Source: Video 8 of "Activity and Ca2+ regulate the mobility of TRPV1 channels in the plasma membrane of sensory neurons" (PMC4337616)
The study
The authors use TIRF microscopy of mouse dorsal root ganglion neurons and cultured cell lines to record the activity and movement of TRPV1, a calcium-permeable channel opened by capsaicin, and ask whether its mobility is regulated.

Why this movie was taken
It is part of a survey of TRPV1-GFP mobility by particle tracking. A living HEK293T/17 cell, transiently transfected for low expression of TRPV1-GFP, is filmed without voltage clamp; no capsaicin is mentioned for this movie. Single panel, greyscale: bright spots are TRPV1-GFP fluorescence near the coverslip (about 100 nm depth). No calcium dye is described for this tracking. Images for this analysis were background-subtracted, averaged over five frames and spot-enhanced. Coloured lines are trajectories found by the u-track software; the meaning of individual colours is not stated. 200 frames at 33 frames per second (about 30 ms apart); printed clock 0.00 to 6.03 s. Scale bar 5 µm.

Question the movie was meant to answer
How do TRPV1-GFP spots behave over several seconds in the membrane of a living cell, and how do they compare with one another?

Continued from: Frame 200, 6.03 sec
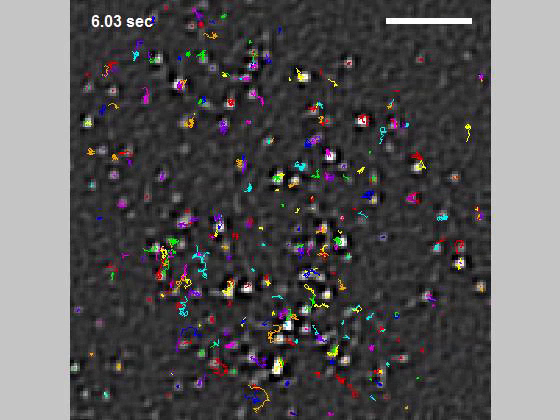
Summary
TRPV1-GFP reports where introduced TRPV1 channels lie at or near the coverslip-facing membrane, not whether they are open. At 0.00 s the channels appear as sparse puncta with a few faint streaks. By 1.03 s many puncta have left compact tracks, while others fade, wander or sharpen at new places. This mixture lasts throughout. A punctum right of centre stays within about a spot width, with flickers, from 0.00 s to about 5.4 s, whereas a curved track at the lower edge, clear by 2.42 s, exceeds 1 µm. Many sites lose and regain signal: one site below the centre empties by 2.5 s and refills by 2.91 s, and another to its lower right is bright near 3.9, 4.4 and 5.0 s. Of two neighbours right of centre lost by 2.65 s, only one flickers back. Channels are probably held locally, perhaps by cytoskeleton, scaffolds or membrane domains, and sometimes released. Blinking, depth changes, bleaching and linking errors could mimic part of this exchange.

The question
The movie answers partly. Over several seconds TRPV1-GFP spots behave differently from one another: about half of those followed for 0.6 s or longer span less than 0.5 µm, while under a tenth exceed 1 µm. About 70% of bright sites are lit one second later, against 20% for membrane just beside them, as local restraint would predict. Compact and long tracks side by side at 2.42, 4.18 and 6.03 s show the contrast most clearly, and spots that stay fixed beside wandering ones argue against whole-cell drift. Single-molecule work in HEK293 cells likewise sorted TRPV1 and TRPV4 into immobile, medium and fast states, about 0.008, 0.04 to 0.05 and 0.2 to 0.3 µm²/s, with confinement near 150 nm for the immobile state (PMC8395219). Switching by one channel, as suggested at 1.30 s and 3.70 s, is less certain because identity can be lost when signal fades. Five-frame averaging also favours slow spots. Without calcium imaging or capsaicin, this movie cannot link mobility to channel activity or identify what restrains the channels.

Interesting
First, wandering tracks tangle together left of centre by 4.18 and 6.03 s, while many upper tracks remain compact. Regional differences in cortical actin or membrane contact could cause this, or local crowding could produce linking errors. I am moderately sure of the pattern, not the cause. Imaging an actin marker, then disrupting actin, would test it.

Second, signal returns to vacated sites, as at 2.91 s and at 4.33 and 5.00 s. Return is clear; reusable traps are only a possibility. Fixed cells would reveal blinking, and two-colour TRPV1 labelling would show whether different channels visit one site. A clathrin, caveolin or ER–plasma membrane contact marker might identify it.

Third, streaks over 1 µm long form and disperse within tenths of a second, as at 2.24 and 4.91 s. They may be ER tubules or vesicles carrying TRPV1, or blurred channels; confidence is low. The row of signal at 2.91 s instead consists largely of separate puncta. An ER marker, surface-only labelling and unaveraged, faster imaging would separate these.

